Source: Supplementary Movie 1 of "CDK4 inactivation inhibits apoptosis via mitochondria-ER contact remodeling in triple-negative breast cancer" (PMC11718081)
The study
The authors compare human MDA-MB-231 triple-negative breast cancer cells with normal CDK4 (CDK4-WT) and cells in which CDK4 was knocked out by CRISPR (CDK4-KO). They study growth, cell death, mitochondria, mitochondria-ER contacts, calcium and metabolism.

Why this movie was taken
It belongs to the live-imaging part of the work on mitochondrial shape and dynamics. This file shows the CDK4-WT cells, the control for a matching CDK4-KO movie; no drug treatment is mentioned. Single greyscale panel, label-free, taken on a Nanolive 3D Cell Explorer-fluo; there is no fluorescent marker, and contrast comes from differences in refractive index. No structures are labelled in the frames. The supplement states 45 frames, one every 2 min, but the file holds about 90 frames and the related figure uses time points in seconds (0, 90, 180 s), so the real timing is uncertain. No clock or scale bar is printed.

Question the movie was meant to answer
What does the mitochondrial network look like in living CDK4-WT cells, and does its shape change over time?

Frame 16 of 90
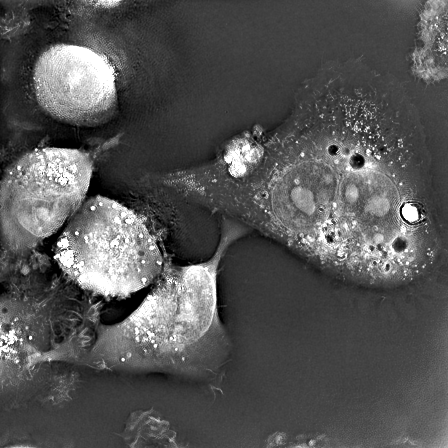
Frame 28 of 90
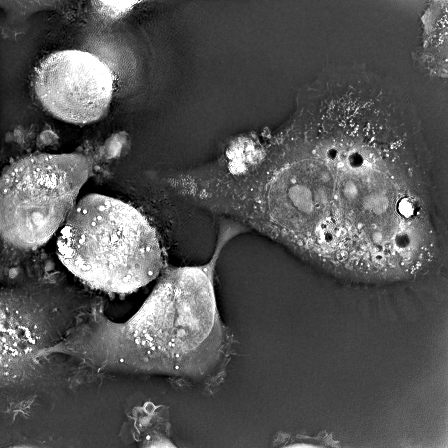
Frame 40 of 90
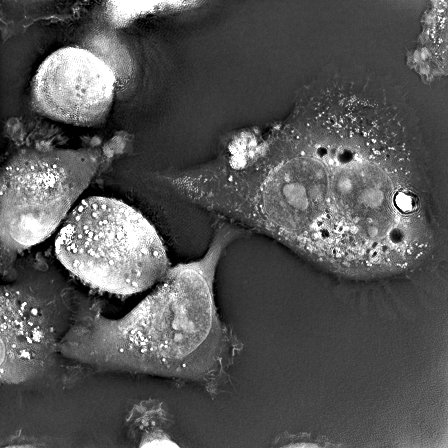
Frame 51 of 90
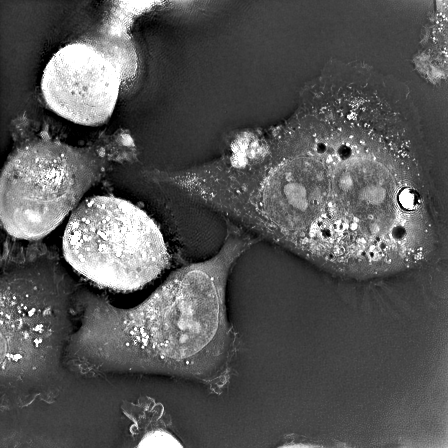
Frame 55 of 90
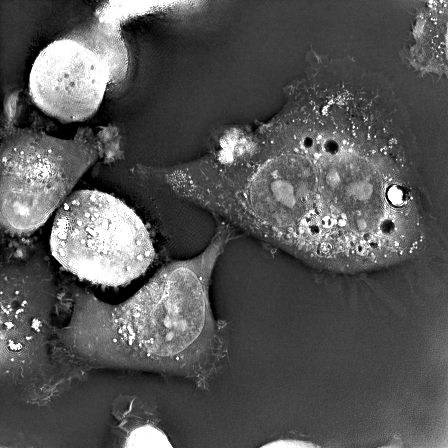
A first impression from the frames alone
Several compact cells grow optically denser together while the thin binucleate cell barely changes. Seen: the rounded cell, the isolated dense cell and the cell at the lower field edge all go from textured to nearly uniformly dense, and the upper neighbour's nucleolus brightens. Substrate background and the binucleate cytoplasm stay similar, so a simple global rescaling is less likely. Known: refractive index follows dry-mass concentration. Inference: cells that lose adhesion may concentrate their contents through water loss, or grow taller into the imaged slice. A shared trend hints at a common cause, such as medium osmolarity, light stress or crowding, rather than one cell's mitosis or death. Such a trend could also confound comparison with the CDK4-KO movie.

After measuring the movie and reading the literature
Rounded cells brighten while one neighbour dims
In this label-free movie two rounded cancer cells become brighter over time, but a neighbour touching them becomes dimmer and the changes are not in step, so the cells more likely change one by one than through a condition shared by the whole dish.

Refractive-index contrast reports local dry matter, but in one displayed slice a tall rounded cell can also look brighter than a thin one. The question is whether several cells here concentrate together, which would suggest a shared stress.

Two tests that the answer needs could not be made or did not succeed. Height and calibrated index need the 3D stack. In the knockout movie, outlining the one cell with a strong brightness swing gave no relation between area and brightness (rho 0.18; 5-frame changes -0.09), though the outline misses its thin sheet. I therefore claim cell-by-cell change, and hold a shape cause only as the likelier explanation.

The brightening is partly real. Of five tracked control cells, two rise strongly (rounded cell 194 to 237; isolated cell 193 to 240), one rises slightly and irregularly, the binucleate cell is about flat, and the bridging cell falls from 159 to 123. Field median and substrate stay constant, so the display was not rescaled. Both bright cells end 59-68% saturated. The isolated cell first dimmed and then recovered. The cell at the lower edge is entering the frame and saturates, so it gives no evidence.

"Together" is not supported. The compact bridging cell, touching the cluster, dims steadily. The two bright cells share a slow upward trend (r 0.79), but their shorter changes are unrelated or slightly opposed (r 0.06 and -0.25). The field-wide rise in saturated pixels is absent in the one other movie, which may only reflect which cells are in view.

Shape is a reasonable but incomplete cause. The rounded cell brightens as its outline contracts, most steeply in frames 1-6 (rho -0.92). Short-term changes are inverse in five of five control cells, weakly in two. Against this, the isolated cell brightens as its outline grows (rho 0.67), and the bridging cell's dimming is unrelated to area after frame 16 (0.03). A slow focus change also remains possible, since fine detail in the binucleate cell sharpens. One knockout cell brightens and dims again (112, 211, 109) while two reference cells stay in narrow bands, which shows that large single-cell swings occur without a field-wide cause.

The paper uses these movies only for mitochondrial shape; Fig. 4e crops to the binucleate cell and Supplementary Fig. 4 does not address density. Rounding cells becoming optically denser is known from holotomography (PMC6922317), and compact cells being denser from MDCK cultures (PMC9597509). Nothing new is established.

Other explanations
1. Shared concentrating cause acting on all compact cells (osmolarity, evaporation, light), about 0.07. For: the 2 strong risers share a slow trend (r 0.79). Against: the adjacent bridging cell dims (r -0.87 with each), binucleate cell does not rise, and no synchrony after trend removal. A stress selective for rounded cells is not excluded.
2. Focus, slice or reconstruction effect on tall cells, about 0.2 as main cause. For: concentric rings and a lobe at the isolated cell, heavy clipping, bridging nucleus becoming crisper, binucleate fine-detail sd rising 16.5 to about 21. Raised because the shape test is weak. Against: in the KO movie 1 cell swings up and down while 2 reference cells stay within 94-109 and 70-93; that speaks for cell-specific change there, not against drift in the WT movie.
3. Global display rescaling, <0.02.
4. Mitotic arrest or early death of individual rounded cells, about 0.1 as main cause. The isolated cell is already round and dense at frame 1. No division or lysis seen; no viability marker.
5. True water loss on rounding at constant dry mass: untested, about 0.05; needs the 3D stack.

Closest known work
Nearest: PMC6922317 (passages opened), holotomography with a Nanolive author: in mouse embryonic stem cells mean dry-mass density rises during mitotic rounding and returns when daughters spread. Same: a rounding cell becomes optically denser. Differs: mitotic, 3D segmented, other cell type.
PMC9597509 (passages opened): compact MDCK cells are denser than spread ones by Raman mass density. Same contrast; differs in being a static, calibrated comparison.
PMC9090331 (passages opened): fast spreading loses water and transiently RAISES density at constant dry mass. Opposite in sign to the dimming bridging cell, whose speed was not matched.
PMC7463699 (passages opened): projected phase imaging; flat regions near background, nuclear region highest. Differs: whole-depth projection.
PMC9090323 (search abstract only): dry-mass density rises at mitotic entry and reverses.
Left as new: nothing established; only an uncalibrated example in MDA-MB-231 cells.

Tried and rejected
Global rescaling. Field jumps at 54-55 as origin. Common timing of the two brightest cells. Lower-edge cell as evidence (enters the frame and saturates). Summed intensity as dry mass: invalid under clipping in one slice; it rose in both bright cells and slightly in the binucleate cell and fell in the bridging cell. Projected area as a general predictor: fails for the isolated WT cell, for the bridging cell after frame 16, and for the KO cell. My first version called the KO cell a shape control; its area had not been measured, and that claim is withdrawn.

